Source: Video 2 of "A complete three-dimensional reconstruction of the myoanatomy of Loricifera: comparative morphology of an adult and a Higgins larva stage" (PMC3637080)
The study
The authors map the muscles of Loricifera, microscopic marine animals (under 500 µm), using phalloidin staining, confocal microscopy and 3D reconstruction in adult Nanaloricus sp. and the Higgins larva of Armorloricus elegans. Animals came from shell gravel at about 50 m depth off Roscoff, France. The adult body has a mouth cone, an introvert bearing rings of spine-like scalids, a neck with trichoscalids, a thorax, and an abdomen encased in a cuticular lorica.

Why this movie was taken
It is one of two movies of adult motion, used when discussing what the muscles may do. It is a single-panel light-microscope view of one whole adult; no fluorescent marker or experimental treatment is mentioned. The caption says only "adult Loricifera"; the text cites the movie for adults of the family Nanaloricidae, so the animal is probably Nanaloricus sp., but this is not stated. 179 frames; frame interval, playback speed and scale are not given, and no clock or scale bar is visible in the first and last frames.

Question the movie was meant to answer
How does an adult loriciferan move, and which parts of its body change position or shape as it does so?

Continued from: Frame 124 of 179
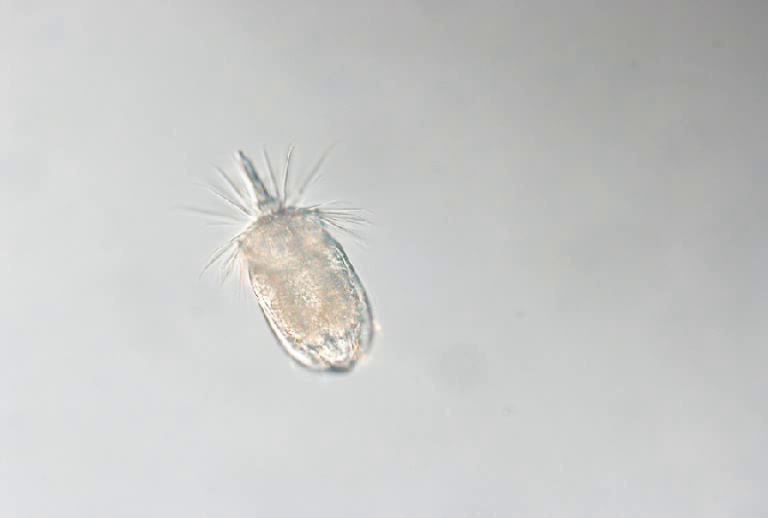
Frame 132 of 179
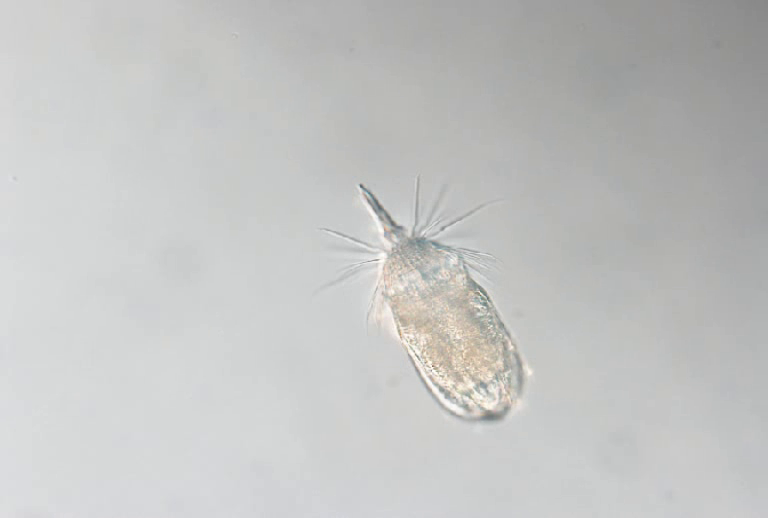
The loriciferan pumps its head in quick, shallow strokes, extending at frame 125, drawing in at 126, out at 127, partly back at 128, out at 129–130, in at 131 and out again at 132. Each extension brings out a tapered, stippled introvert, probably marked by rows of scalid bases, with a pale, pleated neck or thorax region behind it. The mouth cone keeps its length and is carried outward, while the lorica barely changes.

Withdrawal repeatedly gives a dense, forward-tilted crown; extension leaves fewer scalids near the cone and swings the lateral ones rearward. Because crown posture goes with introvert position each time, rolling of the introvert wall gains support as the main cause. The scalids' own muscles could still assist.

Most displacement is shared with the background. Against it the trunk gains perhaps a sixth of its length, without a clear turn. Extensions win ground and withdrawals give some of it back, so these alternating retractions and probably pressure-driven eversions propel it far less than the earlier jumps.

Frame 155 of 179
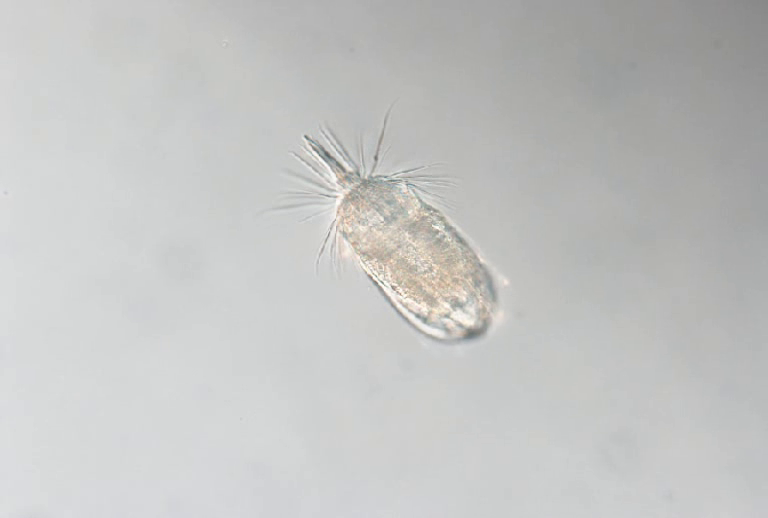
The loriciferan keeps pumping its head in shallow strokes and gains ground gradually, with no jump. At least seven withdrawals fall between frames 132 and 155, and around 132–135 and 148–155 the introvert alternates in and out almost every frame, so true stroke rate may be higher still. Extensions carry the trunk forward by about 8% of its length on average, and withdrawals take back about 3%, sometimes as much as 8%. Net progress is a little over two-fifths of a trunk length, with a turn of about 10°.

Since withdrawal cancels only part of each gain, the strokes must be asymmetric. Retractors probably draw the crown into its dense, forward-tilted posture, while body-cavity pressure brings the introvert out with the lateral scalids swept back. The mouth cone points toward the side of the turn, so off-axis eversion might steer, though uneven scalid thrust would do the same.

A point of the lorica's front rim shows beside the extended introvert, confirming that soft parts slide past armour that keeps nearly the same outline.

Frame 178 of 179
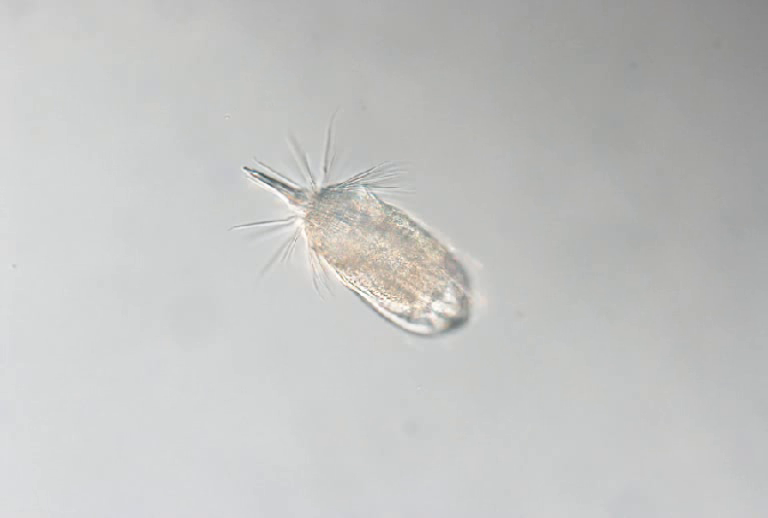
The loriciferan keeps rowing with shallow head strokes, about eight of them in this interval: the introvert is out at frames such as 157, 161, 167, 172, 175 and 178 and drawn in between, as at 159, 163, 169 and 176. Extensions move the trunk forward by about 6% of its length on average; withdrawals slip it back by about 3%, up to 8% in the deeper ones. Most of the late displacement is shared with the background; the true gain is about a third of a trunk length, with a further turn of roughly 10°.

This supports a leaky ratchet: retractors probably gather the scalids into a dense, forward-tilted crown that loses some ground, and body-cavity pressure then spreads and sweeps them back to gain more. The mouth cone again points toward the side of the turn, which fits off-axis steering but does not prove it.

At 159 the lorica's front points stand exposed on both sides, then are largely hidden by the emerging neck and thorax. The armour nearly keeps its outline, though it is about 1% wider in the withdrawn than in the extended frames, a change that yielding plates or slight rolling could give.

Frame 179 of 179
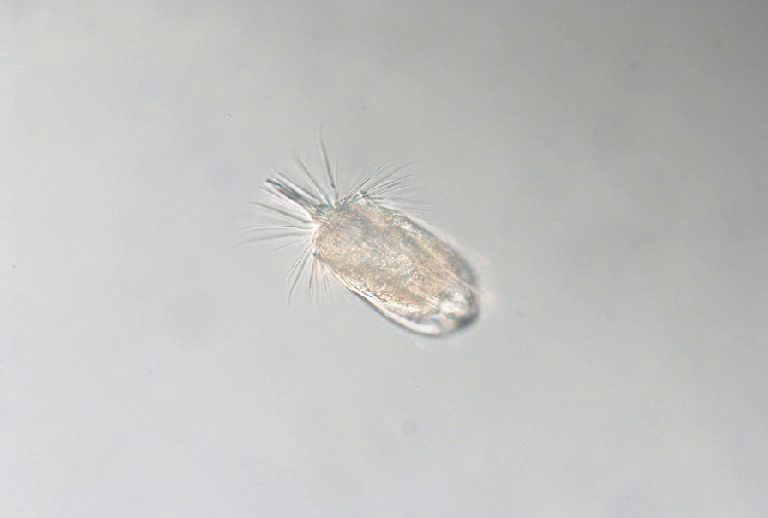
The loriciferan ends the movie starting another withdrawal, drawing its introvert and mouth cone back toward the lorica within one frame. The cone keeps its length and direction while its base moves rearward, so it is carried by the introvert rather than shortening. Lateral scalids swing forward, most clearly a long one that changes from leaning back to leaning forward, and more scalids crowd around the cone. Retractors probably pull the introvert in, and its rolling wall could tilt the scalids, perhaps with help from muscles of their own.

The rear of the trunk slips back about 4% of its length while water particles stay put. As in earlier withdrawals, forward-swinging scalids cost some ground, though less than the extensions gained.

The lorica nearly keeps its outline as the front pulls in. Across the movie, the introvert, neck and scalids produce the motion and the armoured trunk is mainly carried along; muscle action itself remains inferred.

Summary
The adult loriciferan moves by pulling its introvert, neck and thorax into the lorica and pushing them out again. Retractor muscles probably drive withdrawal, and body-cavity pressure probably drives eversion. Scalids gather forward as the introvert sinks and fan or sweep rearward as it emerges, so thrust and recovery differ.

The animal pumps almost continuously from frame 1 to 69, often going in or out from one frame to the next, so stroke counts are minimum values. It gains little before 46 except in two jumps (18–19 and 40–41), then nearly half a trunk length between 46 and 61. From 69 to 75 it closes almost completely, slipping back about a third of a trunk length in the first step and leaving spikes, probably the lorica's front rim, around a few scalid tips. It begins to reopen at 91–92, draws the outer scalids in again by 96 and stays nearly closed until 100. It reopens in pulses from 101 and makes a third jump at 111–112, turning about 50°. Shallow strokes from 125 to 178 bring gradual gains, and at 179 another withdrawal begins. The frame interval is unknown, so no speeds can be given.

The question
The movie answers this partly. It shows clearly which parts move: the introvert slides in and out, the neck and thorax fold and unfold, the scalids change angle, and the mouth cone is carried along without visibly shortening. Frames 1, 88 and 132 show withdrawn, closed and extended states. The lorica is mainly carried along, changing width by only a percent or two with each stroke.

Forward travel accompanies eversion, most clearly at 18–19 and 111–112, judged against still background. In shallow pumping each extension gains roughly 5–10% of a trunk length and each withdrawal gives back a few percent, so progress is a leaky ratchet. The movie does not show which muscles act or how the fast strokes unfold, because each jump fits within one frame step. Loriciferan spinoscalids do have intrinsic muscles (PMC10565385), but scalid angle here follows introvert position so closely that their own part is unresolved.

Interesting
1. The animal seems to have two propulsive modes: jumps of 0.6 to 1 trunk length with turns of about 25–50°, and shallow pumping with small gains. Deep withdrawal could load pressure for rapid release, as before 18–19, but the jump at 40–41 follows only a partial visible withdrawal. I am fairly sure of the two modes, unsure of loading. High-speed video with tracked particles would measure stroke speed and flow.

2. Closure is held, and reopening can be abandoned (91–96) before sudden resumption at 101. This could be sensory checking of the water, or failed pressure build-up. I am sure of the sequence, not its cause. Repeating controlled touch or vibration during reopening, with unstimulated controls, would test it.

3. The lorica is about 1–2% wider when the introvert is in than when it is out, in every pumping spell, and it narrows by about 5% in the third jump. Its plates might yield and help store or move fluid; a fossil stem loriciferan is thought to have expanded and contracted its lorica (PMC3749095). I am fairly sure of the link to the stroke and unsure of its cause, since slight rolling with each stroke would also change width, and a slower broadening from frame 1 to 69 shows that view or focus matters. Simultaneous views from two angles would separate rolling from deformation.

